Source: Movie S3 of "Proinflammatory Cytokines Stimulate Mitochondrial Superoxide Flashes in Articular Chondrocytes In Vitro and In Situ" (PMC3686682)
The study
The authors isolate cartilage cells (chondrocytes) from the hip and knee joints of 4-week-old transgenic mice carrying a fluorescent sensor in their mitochondria, and image them live in culture and in intact cartilage. They ask how mitochondria are arranged, how they behave, and whether they produce superoxide, with and without inflammatory cytokines.

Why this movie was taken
It belongs to the description of cultured chondrocytes (first passage). It is cited with the untreated cells; the caption names no treatment. Green is presumably mt-cpYFP, a sensor targeted to mitochondria, which the authors use as a superoxide indicator: with 488 nm excitation it gets brighter when superoxide rises. It also outlines the mitochondria. Single panel, confocal, 50 frames at 1 frame per second (about 50 s), field 63 × 63 µm (about 0.12 µm per pixel). No clock or scale bar is visible in the first and last frames.

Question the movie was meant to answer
Over tens of seconds, do the brightness and the shape of the mitochondria change, where in the cell, and over how large an area?

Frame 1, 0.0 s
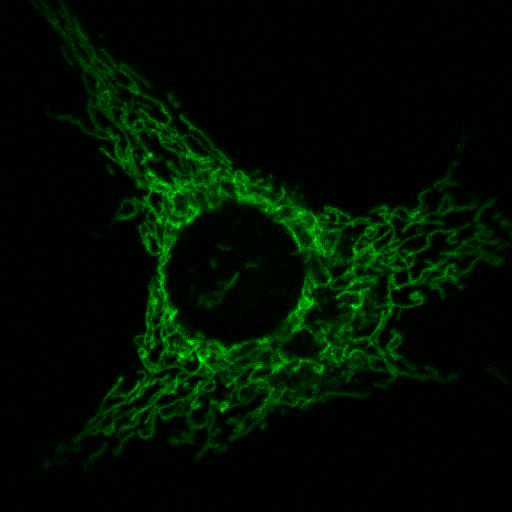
This cultured chondrocyte holds its mitochondria as a dense, largely filamentous network, packed around the nucleus and running out into several spread processes. mt-cpYFP sits in the matrix, so it outlines each organelle and excludes the nucleus, the round void about 18 µm across. The few faint threads across that void are probably mitochondria just above or below the nucleus, or in folds of its envelope.

In cartilage, chondrocytes are rounded and rely mainly on glycolysis. The long arms here suggest a cell that has flattened on its substrate, where mitochondria can extend, probably along microtubules, as the parallel filaments in the processes suggest. Fusion and fission normally set their length, and electrons leaking from the respiratory chain can form superoxide in the matrix. The movie asks whether that output varies within seconds, in single mitochondria or across the network, and whether shape changes with it. In other cells, mt-cpYFP flashes also reflect matrix alkalinization, so brightness alone does not prove superoxide.

At this moment no mitochondrion stands far above its neighbours. The perinuclear signal is stronger, most simply because organelles overlap there. Most filaments are long and slender, with a few loops and short pieces, as expected of an unstressed network. One frame gives only this baseline.

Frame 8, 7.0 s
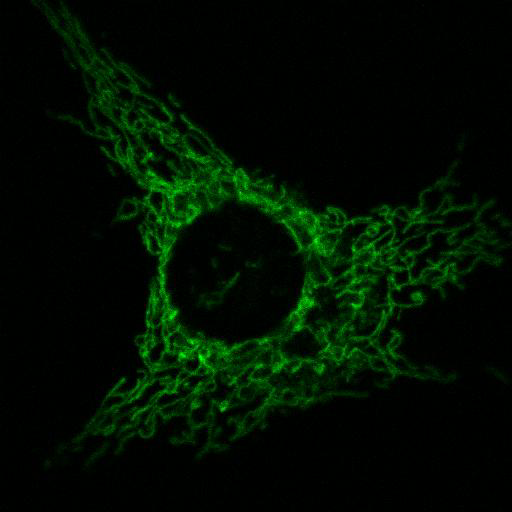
The network stays essentially at rest for these 7 s: no mitochondrion, or group of them, brightens in a sustained way above its neighbours, so mt-cpYFP gives no sign of a superoxide burst or a matrix pH jump in this plane. In other cells, such flashes rise within seconds and last about ten seconds or more, so one-second sampling should have caught the start of one. A steady low output would not stand out, because the sensor's resting signal is not calibrated here.

The filaments mostly keep their courses and contacts, both around the nucleus and in the processes. Motor-driven mitochondria can cover several micrometres in this time, yet none visibly travels that far, so most are probably held by cytoskeletal tethers and by the crowded network itself. A few bend slightly, such as the looped filament at the base of the broad process beside the nucleus. No fission or fusion can be identified with confidence. The threads over the nucleus also persist, which fits real mitochondria rather than noise.

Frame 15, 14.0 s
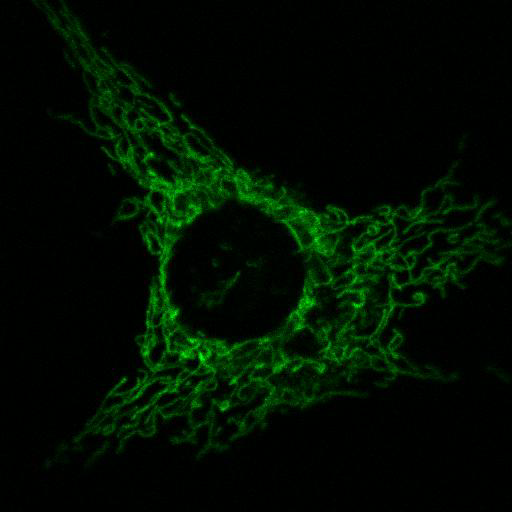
The chondrocyte's network stays at rest for a second 7 s: no mitochondrion or cluster brightens and stays above its neighbours, around the nucleus or in the processes. With 14 s now quiet, mt-cpYFP gives no evidence of a superoxide burst or matrix pH jump in this plane, though rare, brief events could still come later.

The mitochondria do move, but only locally. In the broad process beside the nucleus, a filament with a curled tip keeps its shaft in place while the curl shifts slightly and looks more open. A nearby filament folded into a narrow loop keeps that form, which it already has at 7 s. Free ends that flex while the shafts hold suggest filaments anchored along their length, probably to microtubules, with tips jostled by cytoskeletal forces or thermal motion. Whether the loop is a fused ring or a filament touching itself cannot be told from one optical section. The remaining filaments largely keep their courses, so shape is changing slightly without a matching change in sensor signal.

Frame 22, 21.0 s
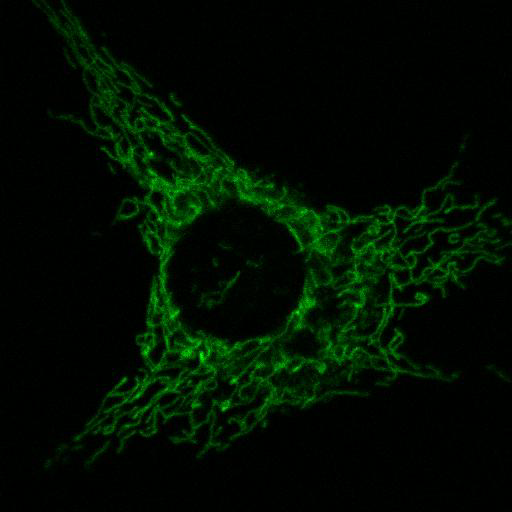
The chondrocyte's network stays structurally stable, and mt-cpYFP still shows no flash after 21 s. The brightest small group, a cluster about 2-3 µm across at the nuclear edge near the base of the lower process, has been bright throughout and shows no rise beyond noise in this interval. Its steady signal probably reflects organelles stacked in a crowded spot, not a burst of superoxide or a pH jump. Mitochondria around the nucleus dim by a few percent while filaments in the processes look crisper, as expected if the focal plane is slowly shifting relative to the cell, so faint local differences deserve caution.

Shape again changes mainly at free ends. The curled tip in the broad process flattens from a ring into a compact hook between about 18 and 21 s while its shaft holds, with no matching brightening. The curl thus remodels within seconds on an anchored filament, and bending or tilting explains it without fission. Longer filaments keep their courses.

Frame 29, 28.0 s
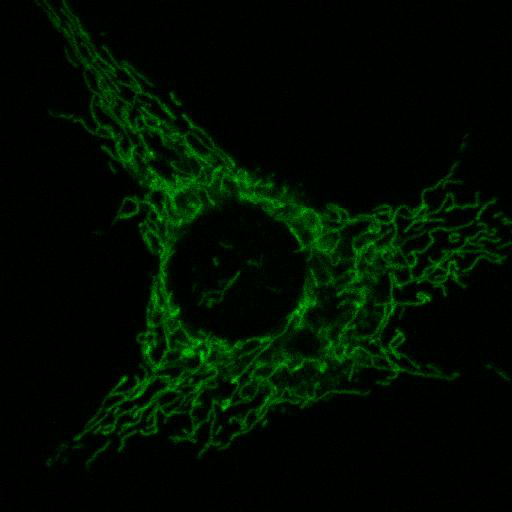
The network still produces no flash by 28 s; what changes is mostly the depth at which the cell is seen. The crowded mitochondria around the nucleus lose about a tenth of their signal over these 7 s, while those in the processes and the threads over the nucleus become slightly brighter or crisper. A fall in one region with a gain in another fits a slow shift of focus toward a different level of the cell better than a change in matrix chemistry. The compact, elongated piece of the nuclear-edge cluster follows the perinuclear trend and weakens gradually from about 22 s, while the clump beside it stays bright. It had not risen first, so this fading is not the decay of a flash; the piece is probably tilting or slipping out of the plane.

Elsewhere the network holds its layout. The curled tip in the broad process remains a compact hook on its fixed shaft, without brightening. A long filament now reads more continuously from the nuclear edge toward the lower process, more likely through focus or alignment than fusion.

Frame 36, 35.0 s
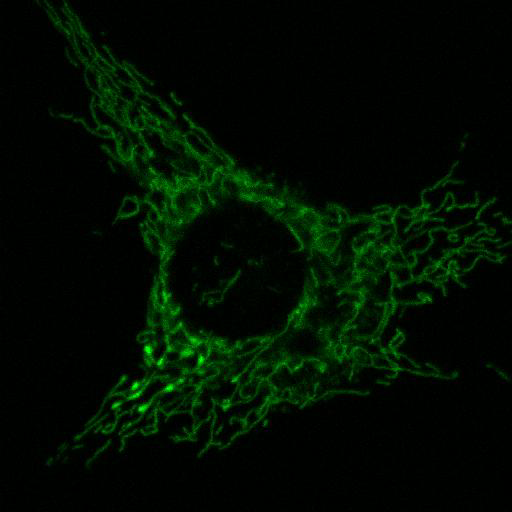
Part of the network now fires: mitochondria at the base of the lower process and along the adjacent nuclear edge brighten together over about 15 µm, only a few percent of the network in view. Nothing rises through 32 s. By 33 s several separate-looking filaments have lit at once, within one sampling interval, so no first mitochondrion can be named; one piece beside the nucleus climbs more slowly, still rising at 35 s. The patch as a whole, silent members included, gains about a third by 33 s and half by 34 s. Mitochondria elsewhere barely change, so focus drift is unlikely. This is the first clear mt-cpYFP flash, although whether the sensor then reports superoxide or only matrix alkalinization is disputed (PMC5331265).

Shape follows within a second. At 33 s the lit filaments are still extended; at 34 s several have shortened from about 2-4 µm to compact beads about 1.1 µm long, and some free ends have retracted about 1 µm, leaving their former places dim. The total gain precedes the shortening, so packing of matrix cannot explain all of it. Beads are 0.6-0.8 µm wide, little more than the filaments were, so this looks more like contraction than swelling. In neurons, mitochondrial redox events accompany similar shortening or beading (PMC4802380). Fission is unproven, because thin connections may persist. The long-bright elongated piece at the nuclear edge joins in; the clump beside it gains only slightly.

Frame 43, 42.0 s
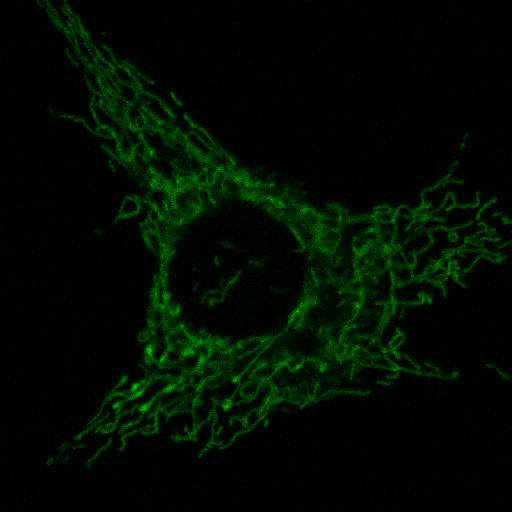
The flash is now subsiding: the mitochondria at the base of the lower process hold a plateau to about 37 s, then dim together, and by 42 s the patch keeps roughly 40% of its extra signal, carried by a few short segments. The rise took 1-2 s, the fall to half came near 41 s, and the gain stayed above half for about 8 s, like flashes in muscle, whose width at half height is also about 8 s, although their rise is slower (PMC2946926). The piece beside the nucleus that climbed slowly peaks near 36 s. Mitochondria outside the patch and the threads over the nucleus dim by less than a tenth, so bleaching or focus drift does not explain the decline, and no new mitochondria have joined.

Shape lags behind. Most of the beads are still compact at 42 s, though some have begun to lengthen, with filament visible between them. Part of that may be the beads fading, but persistent connections argue against wholesale fragmentation. The ends that retracted have not returned to their former places. The matrix keeps its sensor, since the patch has not fallen below its surroundings, so the membranes have probably not ruptured. A brief disturbance of the inner membrane, with matrix chemistry recovering before shape, would fit; a permeability opening is one candidate, but membrane potential was not measured here.

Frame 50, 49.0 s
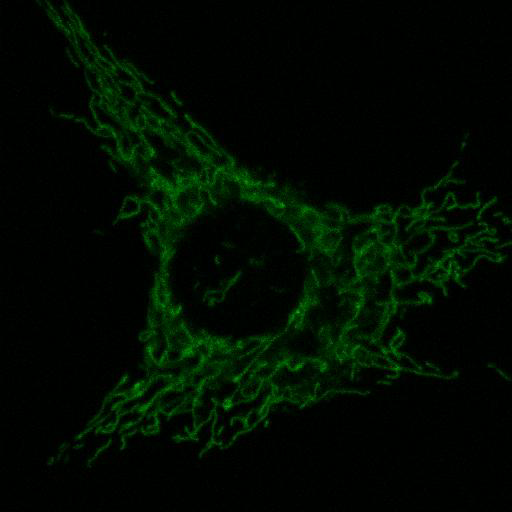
The flash is all but over: by 49 s the patch is within about 7% of its pre-flash mt-cpYFP level relative to the rest of the network, with only a short segment in the process slightly brighter. From onset at about 33 s, the event lasted roughly 15 s, with a fast rise and slow decay. The whole network is also dimmer, most around the nucleus and much less in the processes, as slow focus change with some bleaching would give, but the patch loses clearly more. Its superoxide or pH disturbance has therefore largely cleared, and it never spread beyond the patch.

Shape recovers only in part. Several beads seen at 42 s have lengthened into thinner filaments or hooks along roughly their former courses, yet the ends that pulled back about 1 µm have not refilled their old places, where signal is still near half or less of its pre-flash level. Re-elongation favours reversible contraction of the matrix over lasting fission, although fading makes beads look smaller and rapid refusion cannot be excluded. A rounded mitochondrion beneath the nucleus, compact throughout, stays steady. Transient permeability opening remains possible, but membrane potential and pH would have to be measured to test it.

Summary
This cultured chondrocyte holds a dense network of filamentous mitochondria around its nucleus and along its processes, and the network keeps its layout for the whole 50 s. Through 32 s mt-cpYFP shows no flash: free ends curl and flex on fixed shafts, and a bright 2-3 µm cluster at the nuclear edge is bright from the start, with its elongated piece fading after about 22 s. By 33 s several mitochondria at the base of the lower process and the nuclear edge brighten together, and at 34 s many have shortened into beads. The patch, silent members included, gains about half, holds to about 37 s, is back to half of that gain near 41 s and is close to its earlier level by 49 s. Many beads re-elongate, but some retracted ends do not return. Mitochondria elsewhere do not flash; those around the nucleus dim most, probably through focus drift with some bleaching. A brief inner-membrane disturbance, perhaps a permeability opening, could link signal and contraction. Swelling was not evident, and the sensor cannot separate superoxide from alkalinization; some work finds it responds to pH and not superoxide (PMC5331265).

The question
Yes: brightness and shape both change within tens of seconds, in one local group of mitochondria. The flash occupies the base of the lower process and the adjacent nuclear edge, about 15 µm long and up to 10 µm wide, some 2-4% of the network in view. It starts between 32 and 33 s, peaks at 34-37 s, stays above half for about 8 s and lasts roughly 15 s. Filaments of 2-4 µm shorten to beads about 1.1 µm long by 34 s and partly recover by 49 s. Comparing 32, 33, 35 and 49 s shows this best. The movie answers clearly on timing, place and area, but only partly on shape, because contraction, fission and refusion are not fully resolved. One cell and one flash give no frequency.

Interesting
1. Free ends pulled back about 1 µm within a second and had not refilled their old places 15 s later, although the signal had nearly recovered. Shape may therefore recover more slowly than matrix chemistry, or the ends may have lost an anchor. Confidence in the retraction is high, in its cause low. Longer recording with labelled microtubules and outer membrane would test this.

2. Separate-looking mitochondria fired within one 1 s interval, one piece beside the nucleus peaked about 2 s later, and close neighbours stayed silent. In other cells, pH flashes pass between contiguous mitochondria without matrix exchange (PMC3981180), so they may be electrically coupled, or share a local trigger such as calcium. Confidence in the near-synchrony is high, in its cause low. Membrane potential and calcium imaging at faster sampling would test this.

3. The flash began before the beads formed, and in another movie of the same study a single mitochondrion flashes with no visible change in length. Brightening therefore does not require shortening, and a mitochondrion beneath the nucleus that was already rounded did not flash. In neurons, redox events accompany shortening and re-elongation, and both redox and pH events occur in clusters (PMC4802380). Confidence is moderate. A membrane potential dye, a second matrix pH sensor, an outer-membrane marker and cyclosporin A would test permeability opening and contraction against fission.

